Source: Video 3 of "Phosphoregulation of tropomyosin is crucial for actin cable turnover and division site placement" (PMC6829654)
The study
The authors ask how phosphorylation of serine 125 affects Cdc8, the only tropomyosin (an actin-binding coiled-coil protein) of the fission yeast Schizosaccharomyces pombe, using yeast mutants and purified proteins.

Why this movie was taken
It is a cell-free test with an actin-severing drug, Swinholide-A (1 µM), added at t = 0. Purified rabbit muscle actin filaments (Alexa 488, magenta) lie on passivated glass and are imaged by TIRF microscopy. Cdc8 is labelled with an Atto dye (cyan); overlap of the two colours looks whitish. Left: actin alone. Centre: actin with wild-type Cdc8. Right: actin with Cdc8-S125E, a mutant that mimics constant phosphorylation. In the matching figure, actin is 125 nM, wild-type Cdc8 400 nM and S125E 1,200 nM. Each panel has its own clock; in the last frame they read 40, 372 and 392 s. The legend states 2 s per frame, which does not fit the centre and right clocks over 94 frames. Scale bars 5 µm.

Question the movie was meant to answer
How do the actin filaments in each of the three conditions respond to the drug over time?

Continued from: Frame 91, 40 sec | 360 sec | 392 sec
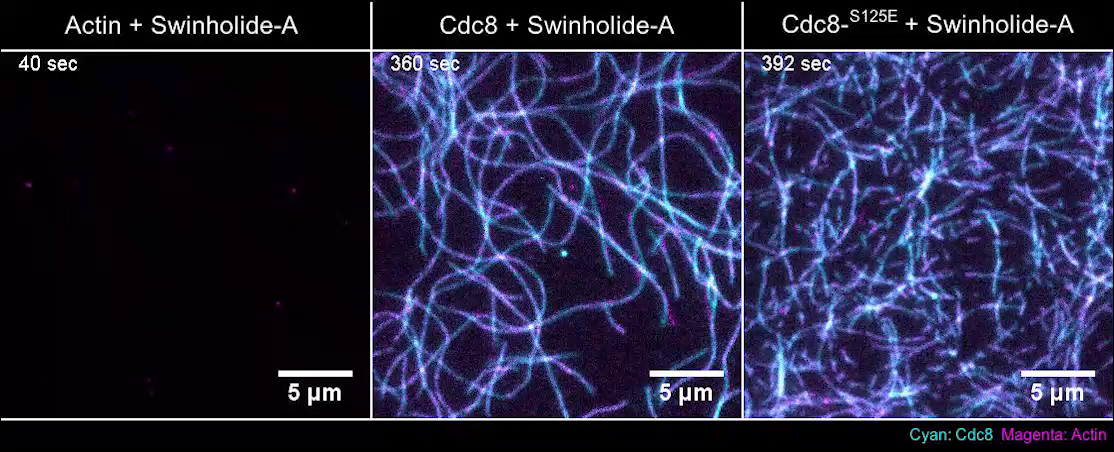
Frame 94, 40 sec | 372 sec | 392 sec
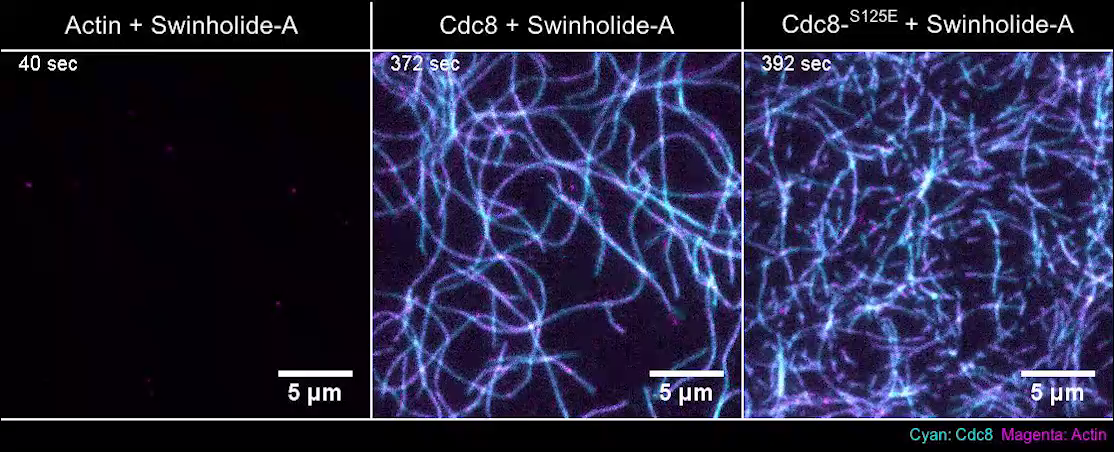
Wild-type Cdc8 still shields actin as its panel ends at 372 s: the long filaments around the open area remain continuous and coated, with no clear internal cut. The end hanging beneath one of them swings gradually to one side at nearly constant length, and the short attached piece holds its bent shape without shortening. The long filament's split tip is the one ambiguous spot. From 364 s its sharp part ends slightly short, with faint actin and Cdc8 patches beyond, so it is probably flexing in and out of the TIRF layer, though a small end loss is possible. The Cdc8-rich spot is gone by 364 s, so it was only passing through.

Together, bare actin was destroyed within 30 s, S125E-coated actin fragmented over minutes, and wild-type-coated actin stayed largely whole, with no net rise in free ends. S125E thus appears to protect only partly, even at threefold higher concentration, probably because weaker or shorter-lived binding leaves brief gaps; reduced actin binding by S125E is known from other work (PMC7411518). Binding is not measured here, and the starting networks differ.

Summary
Actin subunits form helical filaments that Swinholide-A, known from other work to bind two subunits and break filaments (PMC8150546), can sever and sequester. Cdc8 dimers join end to end along these filaments and probably hinder the drug or brace neighbouring subunits. Bare actin stayed mostly continuous for about 6 s, opened internal gaps by 8–10 s, became rows of pieces by 16 s and was essentially gone by 30 s. Cdc8-S125E coated actin throughout but only delayed severing. The network looked intact at 64 s, first gaps opened between 80 and 112 s, free ends per filament length nearly doubled by 120 s and rose three- to fourfold by 392 s, when thin filaments were widely fragmented. The pieces kept their coat, so severing probably began at brief local gaps in it. Wild-type Cdc8 kept most filaments long and coated to 372 s, with total filament length and free-end density about where they started and free ends swinging with little change in length. Many apparent colour separations at tips were probably movement between channel exposures.

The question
Bare actin is destroyed within 30 s, S125E-coated actin is severed progressively over minutes, and wild-type-coated actin remains largely whole. The movie answers the visible response clearly: compare bare actin at 0, 16 and 30 s, S125E at 64, 120, 192, 288 and 392 s, and wild type at 288 and 372 s. The matched 288 s frames best separate the two coats: S125E has about three times its starting density of free ends, wild type no more than it began with, despite the threefold higher S125E concentration. The ranking also holds if every frame were 2 s apart, as the legend says, because S125E is fragmented by frame 50 and wild type is still whole at frame 94. Compression refreshes the S125E picture fully only about every fifth frame, so single cuts there are timed to about 40 s. The movie answers only partly how much protection phosphorylation removes and why. One field per condition is shown, starting densities differ, individual breaks are hard to count in the dense networks, and binding and drug delivery are not measured.

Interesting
1. Severed S125E pieces persist, still coated, whereas bare pieces vanish. One cut leaves a gap that hardly widens over the next minute. The coat may slow end loss or hold fragments near the glass even where it fails to stop cutting. The persistence is clear, its cause uncertain. Anchored filaments in a flow cell would separate shortening from detachment, and single-molecule Cdc8 imaging would test whether gaps precede cuts.

2. Thick strands and nodes outlast thin filaments, with bare actin or S125E, and thick S125E-coated strands also outlast thin ones in the paper's companion cofilin movie. Bundled filaments may need several cuts or shield one another. I am fairly confident of the pattern, but overlap could hide breaks. Compare single filaments with crosslinked bundles, counting filaments by intensity.

3. Wild-type-coated free ends keep nearly the same length for minutes, although 1 µM drug far exceeds 125 nM actin and should soak up free subunits. The coat, or drug bound at the ends, may therefore block end loss as well as cutting. I am moderately confident that the ends are stable, since only a few could be followed, and unsure why. Tracking marked ends with Swinholide-A, with a drug that only sequesters monomers, and with no drug would separate these.

